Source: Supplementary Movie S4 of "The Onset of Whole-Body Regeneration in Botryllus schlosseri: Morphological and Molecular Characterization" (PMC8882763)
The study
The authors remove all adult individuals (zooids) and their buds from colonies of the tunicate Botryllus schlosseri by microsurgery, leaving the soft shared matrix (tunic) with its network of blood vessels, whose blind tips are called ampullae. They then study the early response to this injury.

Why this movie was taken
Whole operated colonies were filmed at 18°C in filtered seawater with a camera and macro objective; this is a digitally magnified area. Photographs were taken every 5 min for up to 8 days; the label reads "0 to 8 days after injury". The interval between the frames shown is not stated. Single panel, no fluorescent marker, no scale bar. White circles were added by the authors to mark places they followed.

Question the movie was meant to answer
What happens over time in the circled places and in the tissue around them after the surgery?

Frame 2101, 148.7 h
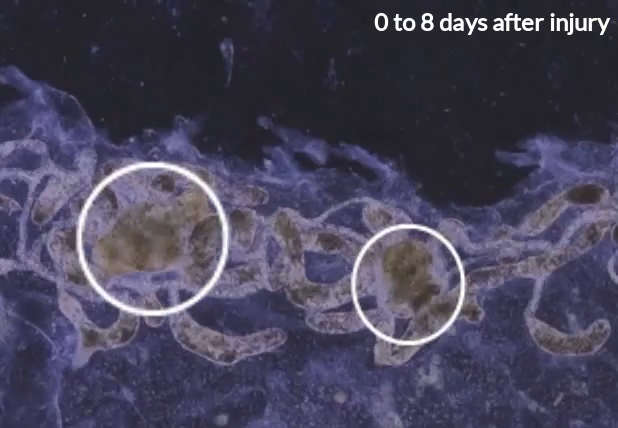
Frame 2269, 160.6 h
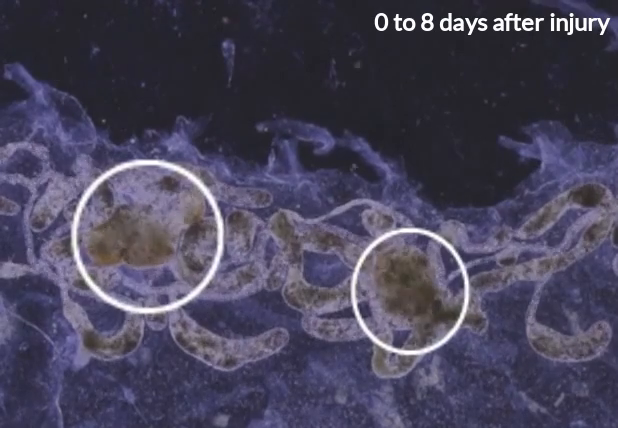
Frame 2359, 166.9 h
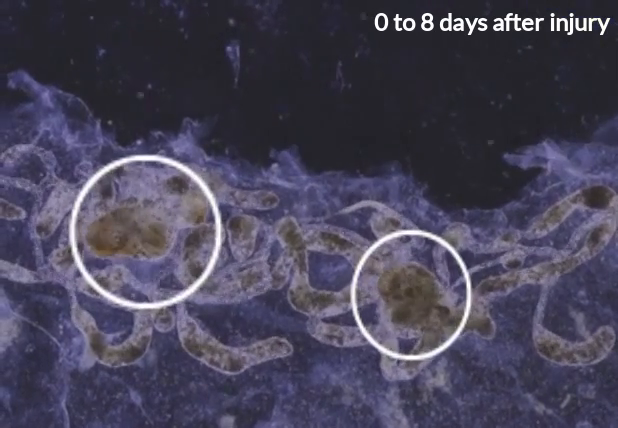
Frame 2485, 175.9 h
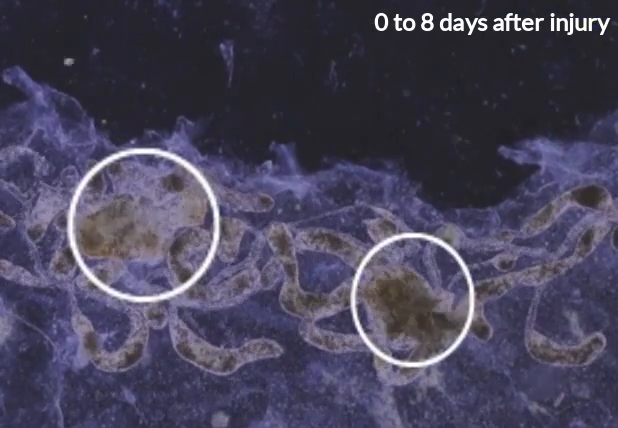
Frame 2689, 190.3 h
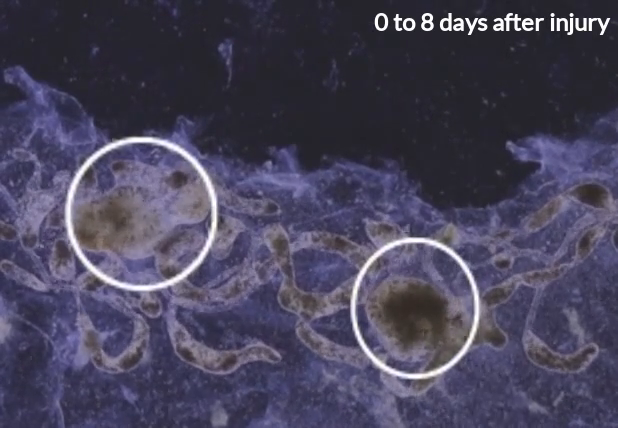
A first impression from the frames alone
The first body loses pigment while the second keeps gaining it: possible competition between two bud candidates sharing one circulation. Seen: the first body's brown mass is widest and most pigmented around 148 h, is paler and more diffuse by 175-192 h, but keeps its outline. Over the same period the second becomes a dense dark sac. They grew roughly in parallel before about 148 h, so their courses separate. Inference: pigmented hemocytes, and perhaps resources, may be moving from one body to the other through the shared vessels. An early stage of one bud dominating or of the other being resorbed is possible. Opposite trends in two bodies do not prove exchange; the first could be inflating and thinning its pigment while maturing normally.

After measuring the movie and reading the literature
One regenerating body pales while its neighbour darkens
In one sea-squirt colony rebuilding itself after all its animals were cut out, one new body clears its brown pigment after about six days while a younger neighbour turns dense and dark, but a third body also pales and a distant vessel patch also darkens, so the movie does not show whether the two are competing, exchanging cells or merely out of step.

After all zooids are removed from a Botryllus colony, scraps of tissue join the blood vessels and form new bodies. The reader saw one circled body lose pigment while its neighbour gained it, and suggested exchange or competition. Neither can be tested here: no cells are labelled, no vessel is cut, and the film ends before either body opens a siphon.

The divergence itself is real, in one pair of bodies in one colony. The first body's pigment falls by 57% after about 155 h; the second's rises by a third and its dark area by about three quarters. A colour step precedes the main fall and cannot give opposite signs in one frame. The whole-colony movie agrees, but shows the same photographs.

Movies 3, 4 and 5 are crops of the colony in Movie 2. This removes any independent control, but gives more bodies to compare. Both large bodies old enough to judge browned and later paled, the Movie 3 body less strongly. A distant vessel patch darkened too, beginning before the first body's loss. Pigment is therefore shifting in several parts of the colony.

The bodies were not in step. The second browned about 47 h after the first, and the film ends when it is 99 h old; the first peaked at 109 h. Delay alone could explain the split. Against that, the second is darker than the first at equal age, and the Movie 3 body peaked younger.

Direct transfer is weakly supported. About half of the first body's loss could be matched by the second's gain, but not in the first 14 h of the loss. Short-term fluctuations show no coupling, though a control shows that this test would miss modest transfer.

The source paper reports that circled fragments develop into zooids; I found no account of this divergence. Bud competition in this species is published: Nourizadeh and colleagues left two buds on one circulation and obtained one zooid in nine experiments. Their losers became dark and small, and a rescued loser lost pigment. By that criterion, the reader's implied direction is reversed: the dark body, not the pale one, would be the loser. Yet the dark body has not shrunk.

My conclusion: a real but ordinary-looking divergence. The first body is probably clearing as it develops; the second is delayed, failing or abnormal, and delay is at least as likely as loss. Filming to day 13 with heartbeat, and cutting the vessels, would decide.

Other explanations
1) Cells passing directly from body 1 to body 2. For: from 152 to 192 h body 1 loses 642 and body 2 gains 359; in 170-180 h, -333 and +164, so about half could be matched. This corrects my earlier wording that body 2 did not gain. Against: in 156-170 h body 1 loses 323 and body 2 changes by -13; a far rim gains in Movie 2 units 189 to 321, more than body 1 lost there (about 100), and began before body 1's fall. The short-term cross-correlation (-0.31; null median of the same statistic -0.36) shows no coupling, but the positive control fails below about half the fluctuation at zero lag and about three quarters at 2 h, so weaker transfer would be missed. Dense tissue also saturates colour. 15%.
2) Competition with body 2 winning, body 1 resorbing. For: body 2 still growing; body 1's brown core shrinks. Against: published losers darken and shrink, whereas body 1 pales. 12%.
3) Competition with body 2 an early loser. For: extreme darkness; published one-winner rule. Against: body 2 has not shrunk (outline flat at 5.7-5.9 thousand px from 160 h) and its pigment still rises. 30%.
4) Delay only: see best explanation. 40%.
5) Lighting or display: under 3%.
These overlap and need not sum to 100.

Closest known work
PMC8675491 (Nourizadeh et al. 2021; opened). Same: species, surgery, leftover tissue on a shared circulation, bodies growing together and then diverging after about a week. Two buds left gave a single zooid (N = 9); blood-borne, reversible; losers became heavily pigmented and small, a rescued loser lost pigment. Differs: whole buds followed to day 13, experiments cutting vessels; no pigment curves in the parts read.
What is left as new: a measured pigment divergence between two bodies in one colony, with the darker one not yet smaller; no new mechanism.
PMC8882763 (source; opened): no analysis of the divergence found.
PMC7477574: search listing only, not opened.

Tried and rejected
Fixed Lab b* threshold: sensitive to the colour step; replaced. Cross-correlation: no coupling beyond the null, but the control in a check shows low sensitivity, so it is not used as evidence of no transfer. Vessel strip between the bodies: no pulse (6-17 units, then about 1), but a small box, coarse sampling and no positive control. Colour-based outline of body 1: unreliable before about 170 h. Movie 3 as an independent solitary control: rejected, same colony. My first claim that body 2 stayed level during body 1's steepest loss: withdrawn; it depended on the window.

